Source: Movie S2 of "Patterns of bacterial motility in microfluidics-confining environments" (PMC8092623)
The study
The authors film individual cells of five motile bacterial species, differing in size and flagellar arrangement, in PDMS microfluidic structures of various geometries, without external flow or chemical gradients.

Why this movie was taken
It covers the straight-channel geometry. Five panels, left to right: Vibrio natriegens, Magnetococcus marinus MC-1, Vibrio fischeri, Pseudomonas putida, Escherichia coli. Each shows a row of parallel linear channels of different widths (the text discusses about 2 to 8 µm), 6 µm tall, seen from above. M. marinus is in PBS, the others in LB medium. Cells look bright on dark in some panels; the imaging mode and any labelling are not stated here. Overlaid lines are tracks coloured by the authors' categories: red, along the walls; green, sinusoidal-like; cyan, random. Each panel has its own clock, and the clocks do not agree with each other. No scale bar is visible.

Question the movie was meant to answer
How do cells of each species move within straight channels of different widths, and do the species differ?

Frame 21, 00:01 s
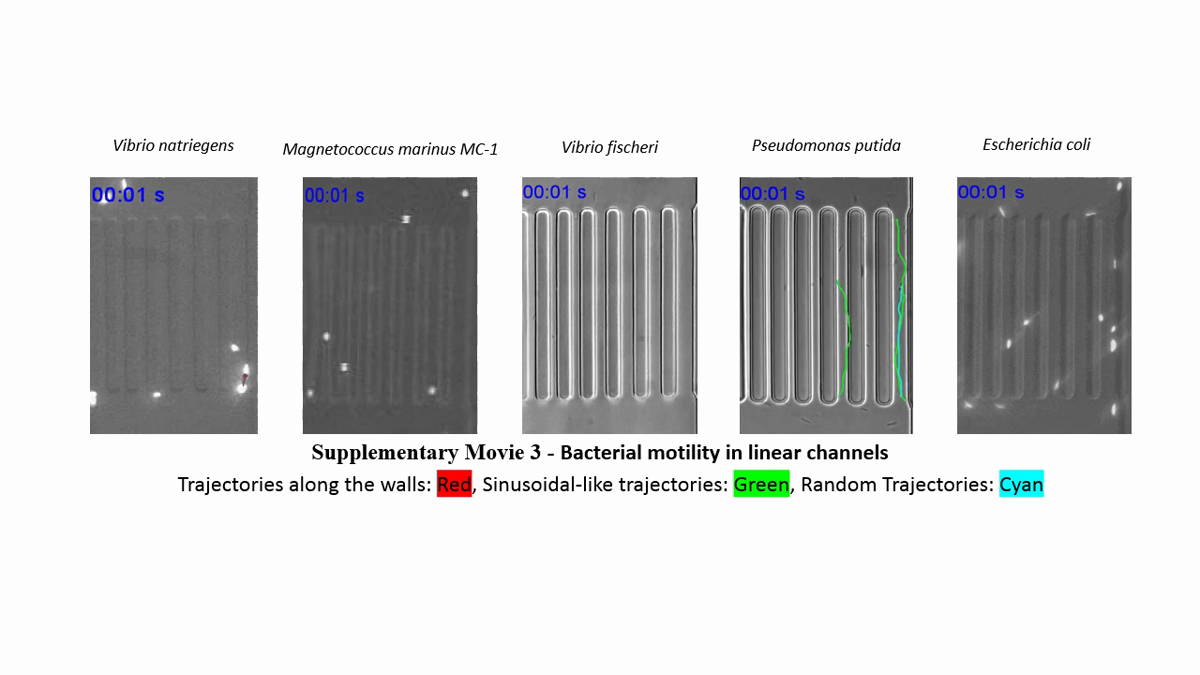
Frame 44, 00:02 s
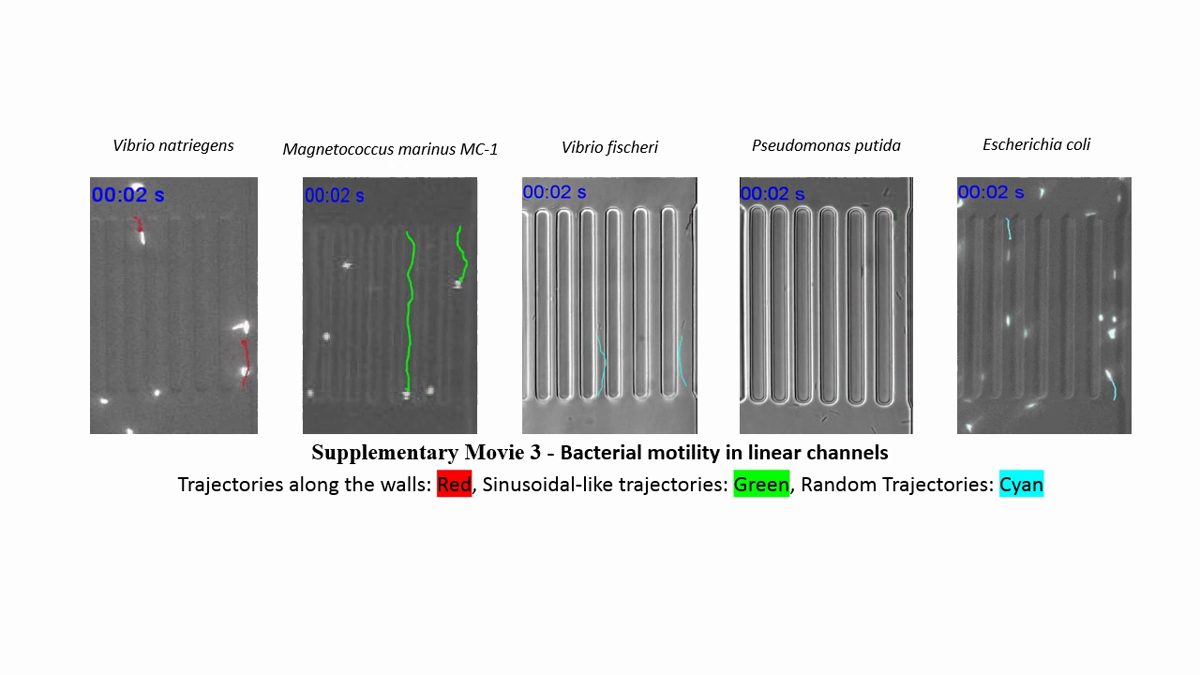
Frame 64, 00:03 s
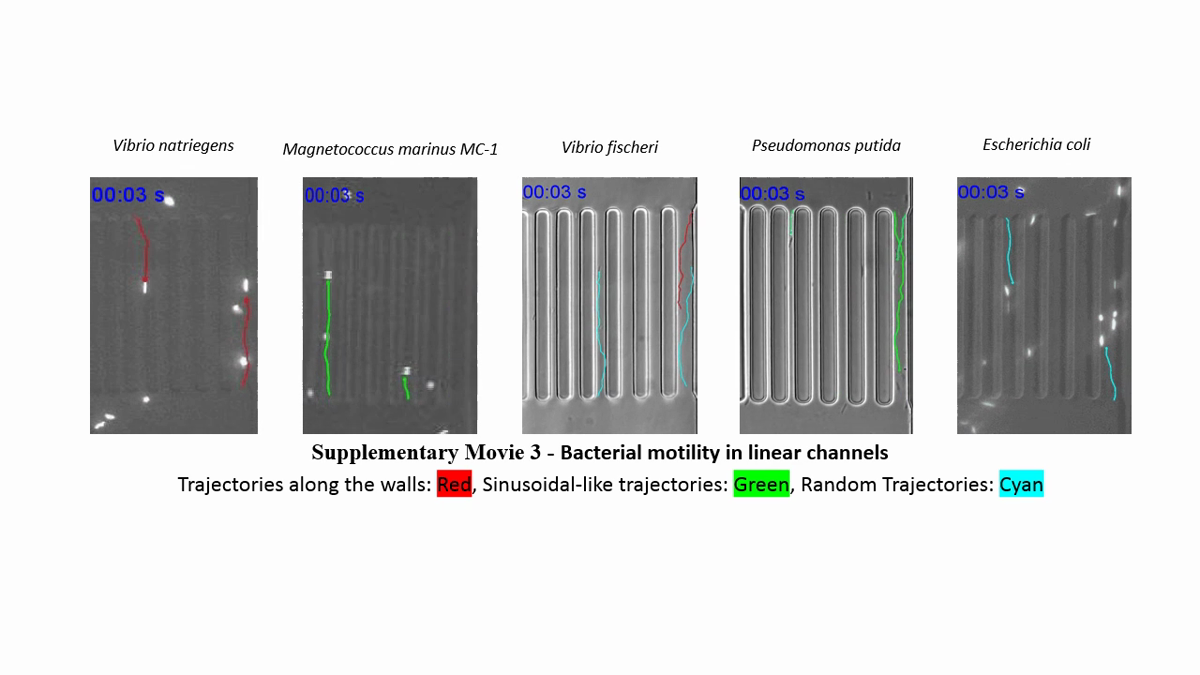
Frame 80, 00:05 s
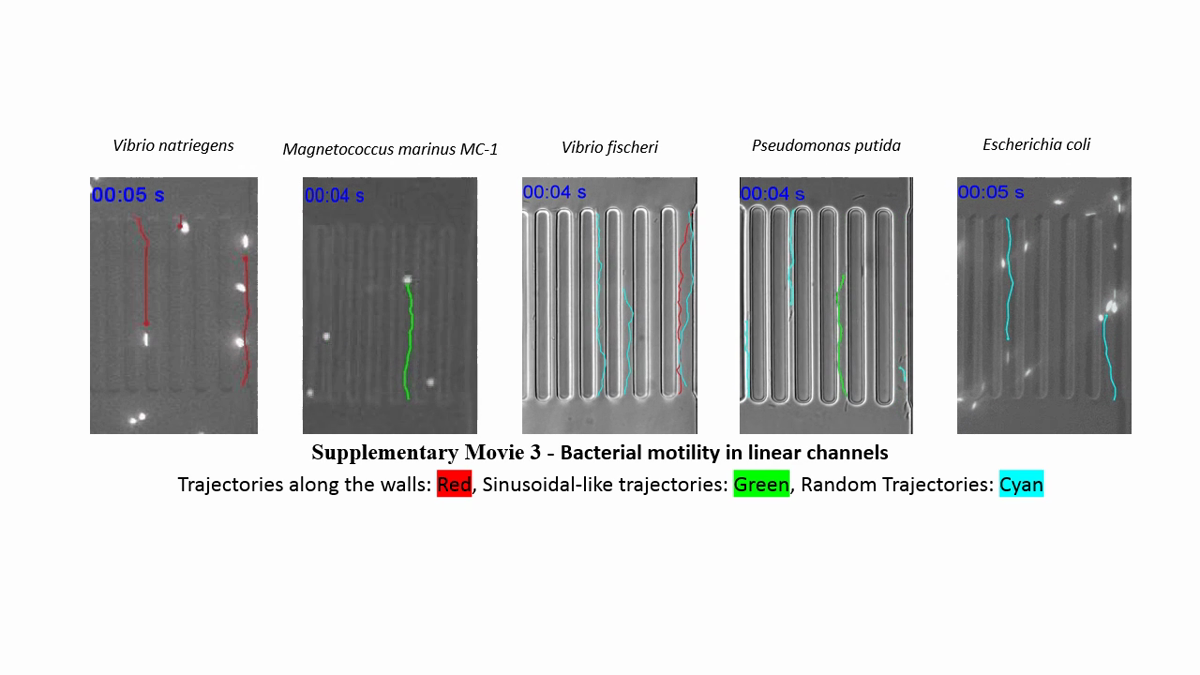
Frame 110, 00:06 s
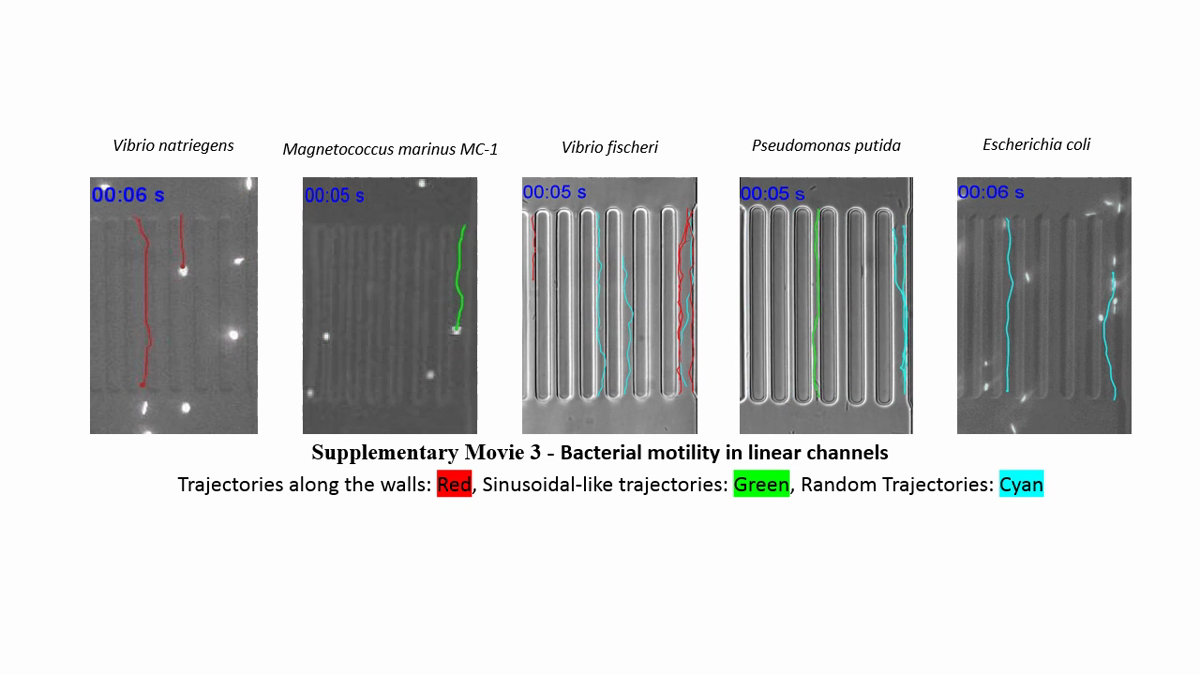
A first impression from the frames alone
M. marinus passages cluster in a few of the available channels. Reading track positions across the sheets, I count about thirteen tracked passages. About twelve lie in only three lanes: the outermost and two near the centre. One uses a lane on the opposite side, one untracked swimmer uses another lane, and the compact neighbour's lane was entered but abandoned. Cells also enter the same lane in close succession (about frames 91-110, 155-181 and 193-219). The notes treat each passage separately and do not remark on lane choice. Wider mouths could capture more cells, but repeated use by the same individuals or the authors' choice of tracks could also do it.

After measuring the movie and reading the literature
Bacteria crowd certain channels, probably by chance
In one short clip 12 of 13 tracked crossings by round magnetic bacteria used three of seven parallel channels, but so few crossings are not clearly more uneven than channel width and chance would give, and the paper's own density map shows every channel in use.

The first reader saw that M. marinus cells in this clip mostly pass through a few of seven channels. The count is right: 12 of 13 tracked passages, or 12 of 14 with an untracked swimmer, lie in three lanes. The panel replays after 300 frames, so this is one clip of about 16 s. Lane spacing fits the paper's 2 to 8 µm series, making the busy lanes 5, 6 and 8 µm.

What could not be tested comes first. No other movie offers parallel lanes of different width, width and position are not separated, and individuals cannot be recognised once they leave the picture.

Is the clustering beyond chance? Not clearly. If entry follows mouth width, the 14 passages give p = 0.11 to 0.25 and all 17 entries p = 0.33 to 0.57. Against that, the tracked subset reaches 0.04 on two of three measures, and the lack of full passages at 7 µm is borderline (p = 0.035 to 0.055). All these values treat entries as independent, yet three arrivals could be cells that had just left, two of them returning to the same lane. Close same-lane entries occur no more than in shuffled sequences (p = 0.40 and 0.25).

The empty 7 µm lane held a slowly drifting compact cell. Both entrants reversed near it, while none of 13 fully seen entrants elsewhere reversed (p = 0.0095, chosen after looking). But both first reached about 5 µm beyond it, so it was not a plug, and no moving cell was detected in the strip above that lane's top mouth. Blocking is therefore at most part of the answer. Top-side supply was very uneven, bottom-side supply nearly even, though these counts include the entering and leaving cells themselves.

The paper plots the relevant quantity. Fig. 4A shows M. marinus in all seven lanes, brightest in 7 and 8 µm and dim in 5 µm, judged by eye. The heavy use of 8 µm agrees; the clip's busy 5 µm and empty 7 µm lanes do not. Other figures on this experiment, S10 to S14, show tracks, wavelengths and velocities but no entry counts. The nearest outside work opened concerns magnetotactic cells in closed traps and E. coli in tunnels or lanes, not choice among lanes.

So the pattern is seen, its excess over width and chance is unproven, and its cause is untested. Few, partly repeated swimmers arriving unevenly is the simplest account, at about 0.6. The claim goes no further than this one clip.

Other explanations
1. Repeated individuals as a contributor: 0.5. For: 3 of 14 hand-listed arrivals have a fitting recent exit on the same side (f13 to f17, 8 to 8 µm; f48 to f56, 6 to 6 µm; f199 to f206, aborted 7 to 6 µm; f206 has two candidate exits). Against: 11 of 14 have none in view; the list is incomplete and includes a mouth touch and an aborted entry.
2. Compact cell turns entrants back in the 7 µm lane: 0.3 as a cause of the 2 reversals. For: 2 of 2 entrants reversed there, 0 of 13 in other lanes seen from entry to exit (Fisher p = 0.0095, post hoc; adding the 4 µm mouth touch weakens it). Against: both bright outlines reached about 9 px (5 µm) beyond the compact cell before turning, so it was not a simple plug; a cell in the 2 µm lane passed a stationary cell; there were no arrivals at the top mouth.
3. Uneven approach (side wall, swimming direction or ambient magnetic field): 0.3. Top supply is very uneven, bottom supply nearly even (8 to 16 per lane); field not reported in passages read.
4. Following into the same lane: 0.05 (shuffles p = 0.40 and 0.25).
5. Authors' choice of tracks: 0.03; only one full passage was untracked.
6. True preference for particular widths: 0.05; Fig. 4A does not repeat it.

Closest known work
PMC8092623 (opened): nearest; same species and device, Fig. 4A occupancy by width. Differs: no entry counts per lane and no clip-level clustering. What is left as new is only a small-sample count. PMC9365388 (opened, passages): single magnetotactic cells in closed circular microtraps, trajectories explained by wall interaction and magnetic torque; no lanes to choose. PMC7214458 (opened, passages): E. coli in tunnels of decreasing section, swimming state. PMC13078776 (opened, passages): E. coli chemotaxis by lane width, not entry choice. PMC12440351, PMC8511139 and PMC12045620 (search abstracts only): magnetotactic cells in pores under field or flow.

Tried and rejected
Track selection as cause (blob tracking agrees). Replayed frames (excluded). Same-lane following (shuffles null). Blockage as full explanation of the empty 7 µm lane (no arrivals at its top mouth). Activity maps of V. natriegens and E. coli gave no usable counts because overlays and lingering cells dominate. Numerical readout of Fig. 4A was not possible: the figure is not in the script's data folder, so brightness is judged by eye.

